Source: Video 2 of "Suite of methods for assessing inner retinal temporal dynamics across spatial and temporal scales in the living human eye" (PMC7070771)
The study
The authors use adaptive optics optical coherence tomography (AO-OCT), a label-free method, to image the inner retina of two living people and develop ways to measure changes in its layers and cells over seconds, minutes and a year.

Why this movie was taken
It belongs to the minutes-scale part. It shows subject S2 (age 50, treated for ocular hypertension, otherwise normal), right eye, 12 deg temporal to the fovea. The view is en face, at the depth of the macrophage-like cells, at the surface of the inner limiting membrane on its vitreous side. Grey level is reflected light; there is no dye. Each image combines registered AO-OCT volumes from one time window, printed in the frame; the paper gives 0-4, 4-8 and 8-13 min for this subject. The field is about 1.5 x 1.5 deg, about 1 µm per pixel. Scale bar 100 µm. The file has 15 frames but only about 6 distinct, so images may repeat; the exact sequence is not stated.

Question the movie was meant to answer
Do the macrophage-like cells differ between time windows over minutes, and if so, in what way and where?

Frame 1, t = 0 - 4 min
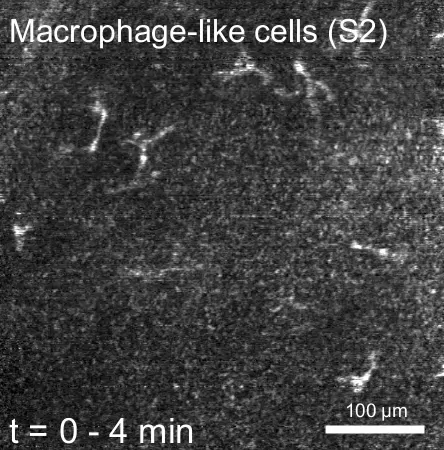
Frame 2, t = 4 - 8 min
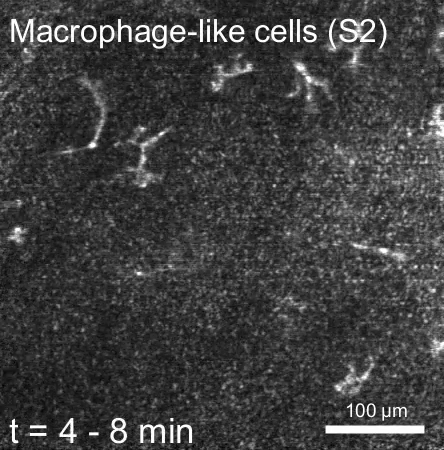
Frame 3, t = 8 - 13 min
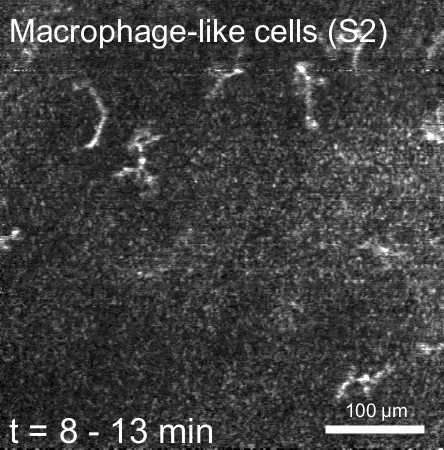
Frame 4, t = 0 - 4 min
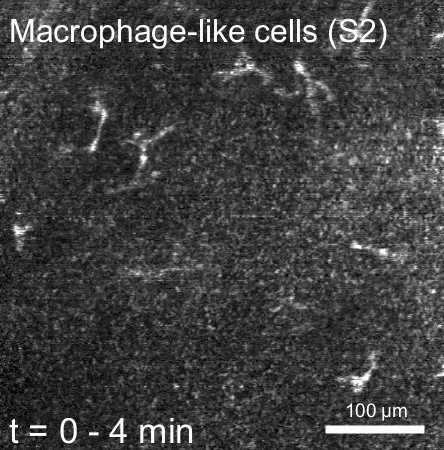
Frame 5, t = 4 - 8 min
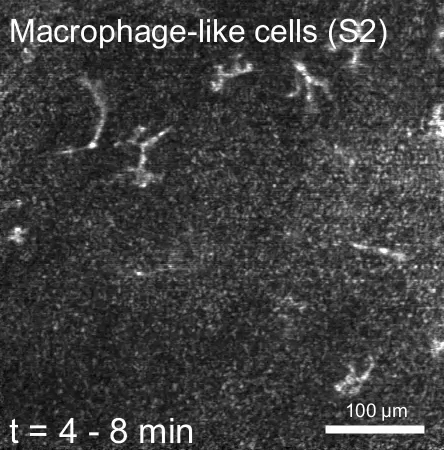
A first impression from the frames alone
A growing process changes from a diffuse, fan-like end to a compact knob. Seen: the lower process is faint at 0-4 min. At 4-8 min it ends in a hazy, widened tip, and at 8-13 min it is a thin line reaching about 10-20 µm farther, with a bright knob. Established: immune-cell and neuronal processes can explore with broad or bulbous tips. Inference: the haze could be a flat exploratory tip or a moving tip smeared by averaging, and the knob a tip that has paused, attached or taken up material. Such a sequence would separate a searching phase from a settled one within minutes in a human eye.

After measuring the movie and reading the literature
Cell arm lengthens and gains bright tip
In a living human eye, one arm of one immune-like cell shows a faint, hazy end for about eight minutes and then reaches roughly 16-19 µm farther with a bright spot at its end, but three multi-minute averages cannot show whether its tip really changed from a searching to a settled form.

First what could not be tested. Telling a real change of tip from dwell time or depth needs short averages and depth profiles; the movie has neither, only three averages of 4-5 min, repeated. The one test available, the S1 movie, came out against a fixed order (0 of 1 cell).

What is seen, in 1 of 1 process followed: the lower arm of a star-shaped, probably hyalocyte, cell ends in a weak haze up to 8 min. At 8-13 min a bright spot lies at its end, 16-19 µm farther. Its peak is 173 grey levels above background against about 40 at the same place before, and it is the same in all five encodings of the window. It is not drift: the background speckle lines up at zero shift, also close to the cell.

'A growing fan becomes a compact knob' is less secure. There was no growth between the first two windows (haze signal 7745 and 7543), and a faint patch farther out in the first window leaves an earlier, longer arm possible. The fan is 14 px wide at 4-8 min, but the knob is itself two lobes, 9-12 px wide. What sets it apart is mainly light, about twice the fan's. A compact bright node was already on this arm at 4-8 min, with the haze beyond it. The fan's flat lower edge hints at a local registration effect, though no frame-wide seam was found.

In S1 an arm shows a bright knob, then broad hazy lobes, then a bright spot, perhaps not at the same end. 

The best-supported reading is ordinary extension and remodelling, seen through averages at one depth. The averaging is in the Methods; that it made this haze is inference. Two measurements go against the simplest form: averaging a constant knob wholly within the fan's area would not halve its light, and the reach implies about 3.5-4 µm/min between window mid-times, above a quoted hyalocyte maximum of 2.0 µm/min whose subject the excerpt does not name. Entry of the tip into the imaged plane would ease both and is the main rival.

The source paper reports process motion over minutes and plots this very knob in Fig. 6a as a blue, third-window-only spot, without comment on tip shape. A review states that human hyalocyte projections extend and retract within minutes; the study behind it could not be opened. This is one more case of known motility, of low interest; only the tip's look in one arm is undescribed, and its cause is untested.

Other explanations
1. Depth change: the end of the arm comes into the imaged plane about 5 µm above the ILM rather than growing (about 20%). For: 4.7 µm axial resolution, one depth, more total light in the knob, the high implied speed. Against: the shaft is visible close up to the knob in window 3. Not testable here.
2. A real switch from broad searching tip to settled or loaded knob (about 8%). For: fan 14 px against shaft 6-7 px; knob holds twice the light. Against: compact node already present in window 2, knob nearly as wide as the fan, order not repeated in S1 (0 of 1), one process and three images.
3. Registration or averaging artefact as sole cause of the fan (about 5%). For: flat lower edge along scan rows; noisy scan lines in the movie. Against: no frame-wide seam at row 113, zero shift, similar haze signal in windows 1 and 2. Cannot explain the knob.
4. Another cell or debris at the end of the arm (about 2%). For: two-lobed spot. Against: a faint shaft leads to it.

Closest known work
Nearest paper opened: the source, PMC7070771. Same: this cell and knob plotted in Fig. 6a, process motility reported. Left as new: only the description of how one tip looks, with no cause shown.
PMC11377362 (hyalocyte review; passages opened): summarises Migacz et al. 2022, human hyalocyte projections extending and retracting within a few minutes; quotes 0.23 ± 0.29 and at most 2.0 µm/min (the excerpt cuts off what moves). No fan-to-knob sequence in the passages read. Migacz et al. (PMC8973177) was tried and is not in the open collection, so unread.
PMC7556865 (mouse label-free AOSLO; passages opened): process remodelling and retraction in resident microglia or hyalocytes; mouse, no tip sequence in the passages.
PMC3026789 (mouse retinal explant microglia; passages opened): process velocities; no tip-shape sequence in the passages.
PMC12834827 (review; passages opened): cites the source for hyalocyte dynamics.
PMC5783715 (microglia; opened, no match for tip terms): abstract describes constant extension and retraction.

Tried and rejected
Drift between windows as the cause: rejected, zero shift in every region. A 12-row strip pattern: no 12-row peak in the row-difference periodogram; the only shared peak, 4 px, is at the lower limit tested and also in the columns. Frame-wide seam at row 113: not found. Compression noise as source of the knob: rejected, five encodings agree. Steady growth over all three windows: not supported. Saturation: about 0.12% of pixels or fewer at 250 or more in rows 60-399; knob centre not specifically checked. Not run: a blind count of hazy and bright ends over all cells; other S2 cells were judged by eye only and are not used as a count.

